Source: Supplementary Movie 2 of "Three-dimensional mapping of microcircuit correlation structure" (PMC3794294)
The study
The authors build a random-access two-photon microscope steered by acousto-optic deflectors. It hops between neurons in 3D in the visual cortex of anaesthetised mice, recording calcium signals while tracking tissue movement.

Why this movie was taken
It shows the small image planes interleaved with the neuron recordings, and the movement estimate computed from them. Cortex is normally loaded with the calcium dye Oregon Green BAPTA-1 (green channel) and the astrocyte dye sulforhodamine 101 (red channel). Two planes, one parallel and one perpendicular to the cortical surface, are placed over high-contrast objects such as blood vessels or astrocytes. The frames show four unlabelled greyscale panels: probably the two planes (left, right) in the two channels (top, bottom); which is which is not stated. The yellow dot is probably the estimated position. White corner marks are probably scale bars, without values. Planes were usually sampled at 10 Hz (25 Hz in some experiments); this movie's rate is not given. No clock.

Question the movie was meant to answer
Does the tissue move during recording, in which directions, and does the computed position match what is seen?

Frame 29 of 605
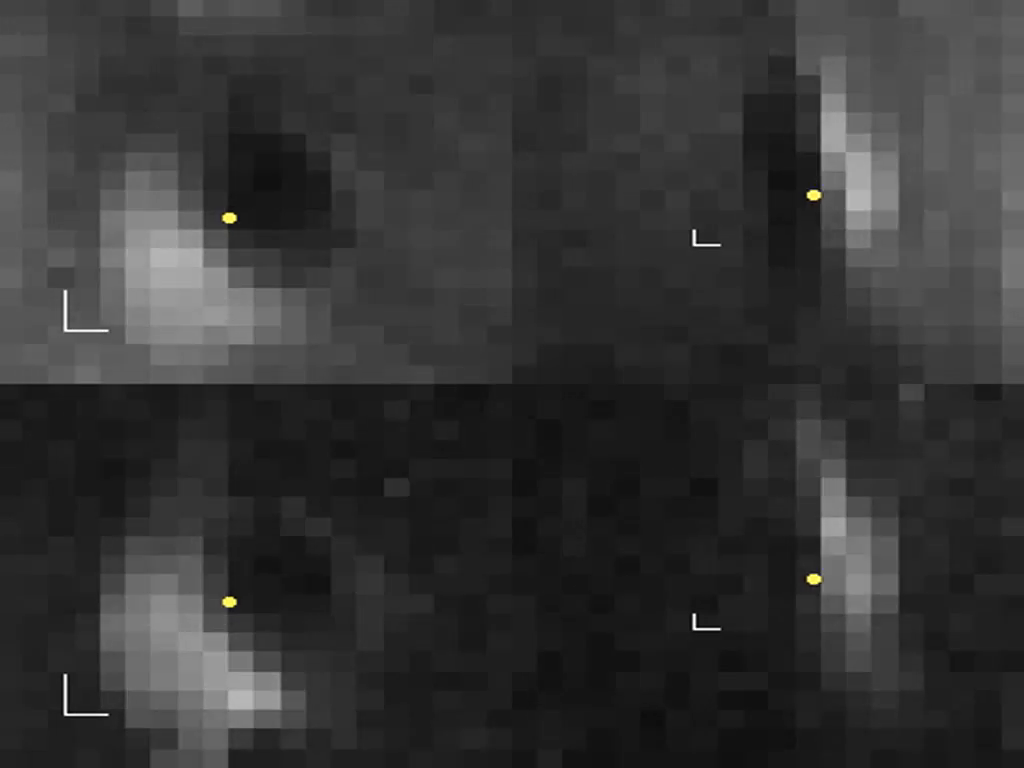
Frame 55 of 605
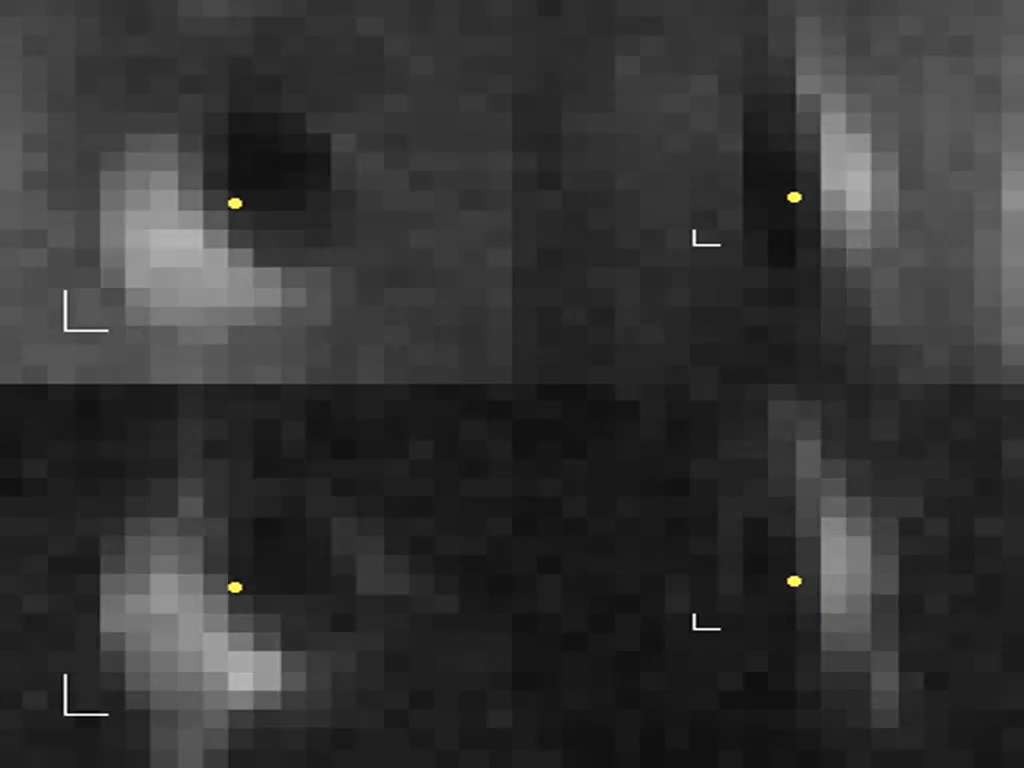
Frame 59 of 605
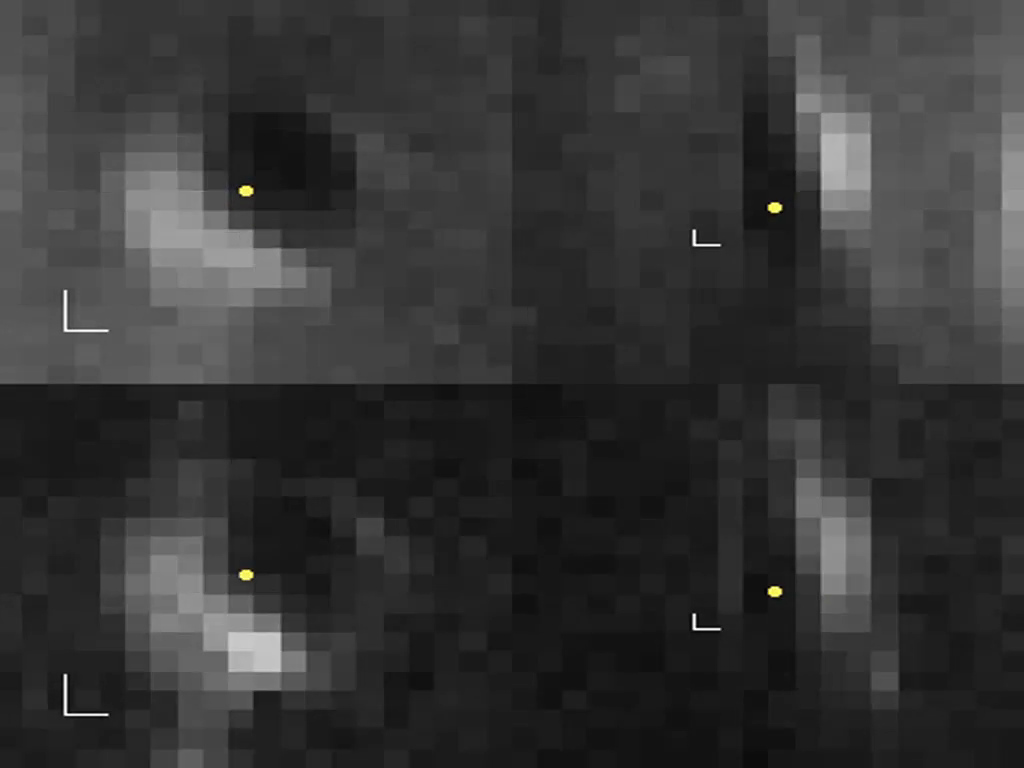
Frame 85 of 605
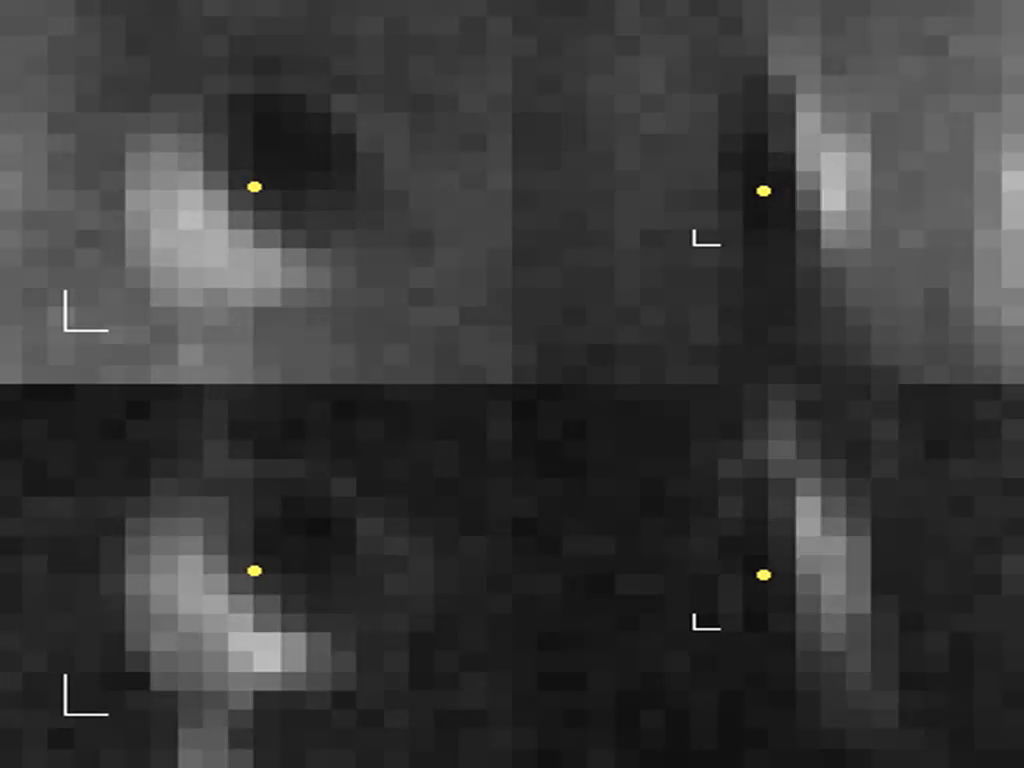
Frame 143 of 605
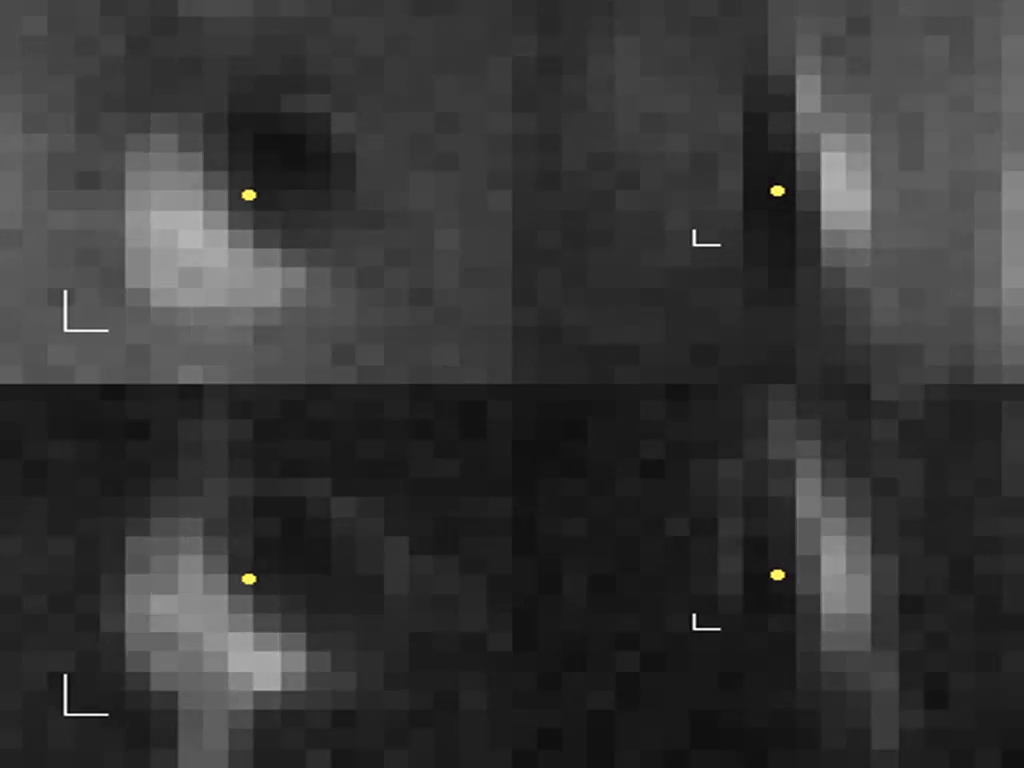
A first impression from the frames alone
The cortex slides along nearly one straight line in the left plane, and the kick leaves that line. The estimate at frames 1, 29, 52, 85, 173, 213, 259, 371, 445 and 495 falls close to one diagonal, from down and toward the astrocyte's side to up and away from it. Slow drift, small swings and recoil share this track. At frame 467 the estimate is clearly off it, too far toward the astrocyte's side for its height, and the cell and lumen show the same sideways kick. Inference: one soft mechanical direction, perhaps set by the brain's fixation or the window edge, carries most motion. A second force in another direction acts only around the depth jump. The notes treat kick and recoil as one sequence, whereas the geometry suggests two mechanisms.

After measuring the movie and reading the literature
Brain slides one way, but jolts sideways
In one recording from one anaesthetised mouse, the imaged cortex drifts and springs back along almost one straight sideways line, and leaves it clearly only for a few frames at all three sudden depth jumps, each time to the same side.

What cannot be tested comes first. This is one movie of one site, with no breathing, muscle or clock record; the only other movie is an animation. The cause of the movement, and whether one force or two act, stays open. The vertical plane, nearly blind to the direction in question, shows no change at the kicks.

What is seen is clear. I tracked the yellow estimate through 303 frames and separately registered the left-plane images. Sideways movement is almost one-dimensional: 98% of the dot's lateral variance lies on one axis, 96% by image registration in either channel, and this holds in 4 of 4 epochs. Drift and slow return share the line. Small swings do too, although part of that jitter could be tracker noise.

At 3 of 3 depth jumps the tissue leaves the line to the same side. Frames 467, 57 and 253 are the three largest detrended outliers in the dot and both image channels, by about 0.7-1.1 image pixels. Choosing events by depth step alone, at most 1 of 20,000 random triples did as well, and no other frame reaches the weakest kick. Fast steps without a depth jump stay on the line. The line itself creeps slowly, which makes the weakest kick, at 253, less striking before detrending.

Artefacts were tested. Of 700 frames spliced from two event-free frames, none reached the 467 excursion; two reached the weakest but fitted a rigid template far worse than the real frames. Neighbour splices reproduce at most about 60%. All sub-windows agree. Depth crosstalk is about ten times too small, and depth stays high after the kick has gone. The tracker's diagonal second plane is not the cause, because the left plane alone shows the same.

The interpretation is only partly supported. In three dimensions the path is not a line; depth is a second large component. The slide starts 4-8 frames early, kick and depth jump come within about two frames, then the slide completes. The kick fades in 2-6 frames, depth with constants of 15-22, the slide over hundreds. That suggests distinct mechanical modes, but one jolt on an uneven, viscoelastic support would do.

The paper already reports brief large motion transients and plots one session (Figure 2C), but gives no lateral direction or sequence. An awake-mouse study found one-directional depth shifts. What remains new is modest: the line and the repeated same-side kick, in one recording.

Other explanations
1. One impulse with anisotropic relaxation rather than two forces: not excluded, 0.55; this rivals the mechanism, not the observation.
2. Scan composite (frame taken while tissue moved). Splices of before and after frames reach off-axis -0.30 to -0.36 px against -0.99 at 467, -0.67 against -1.08 at 57, -0.31 against -0.61 at 253. 700 two- or three-part splices of any two event-free frames, including there-and-back motion, reached -0.61 in 2 cases and -0.99 in none; none of these fitted a rigid template as well as the real frames (102 and 261 against 23-33). Best splice matches are poor (mse 64-118). About 0.04. Unknown true scan order is the remaining gap.
3. Depth crosstalk from a slanted object. Outside events the slope is -0.03 per bar, about ten times too small; at 255-259 and 471 depth is near maximum while off-axis is near zero. About 0.06; a small contribution is possible.
4. Tracker artefact. The vertical plane's horizontal dot is -0.83x + 0.92y, near the motion line, so it adds information along it. The left plane alone gives the same line and kicks: 0.03.
5. Vessel dilation: astrocyte-side and lumen-side windows move together: 0.03.

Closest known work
Nearest: PMC3794294 (source, opened). Same: brief abrupt 3D movement in this preparation, plotted over time in Figure 2C, plus drift and cardiac/respiratory motion. Left as new: the lateral near-straight line, and the same-side off-line kick at 3 of 3 depth jumps in one movie.
PMC7318612 (opened by passages): awake mouse V1; depth shifts commonly up to 5 um with running, typically one direction. Same: stereotyped brain displacement. Differs: awake, axial, no lateral line or kick in the passages read.
PMC5559509 (opened by passages): motion-correction method; no motion-direction result in the passages read.
All ten searches gave no direct match from titles and openings; they also missed motion studies I recall, so absence is weak evidence.

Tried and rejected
Frame blending: 57 and 467 fit a mix of neighbours 3-5 times worse than one rigid shift; 253 was less decisive for adjacent frames (43 against 34). Vertical-plane fit residual: no peak at any of the 3 kicks, so no support; that plane is nearly blind to the kick direction. Even frames are unavailable (view_frames returned the odd neighbour), so kick duration and kick-depth order are coarse to 2 frames. Side finding, not pursued: the dot does not follow image shift one-to-one (image y is 1.34 times dot y, x 0.9, vertical-plane x 0.45) and its vertical motion in the right panels is opposite to the registered image (r -0.80 and -0.84). The physical angle and micron sizes are therefore unknown; straightness is not affected. My first random test chose windows at the kicks themselves; it was replaced by one choosing events by depth only.

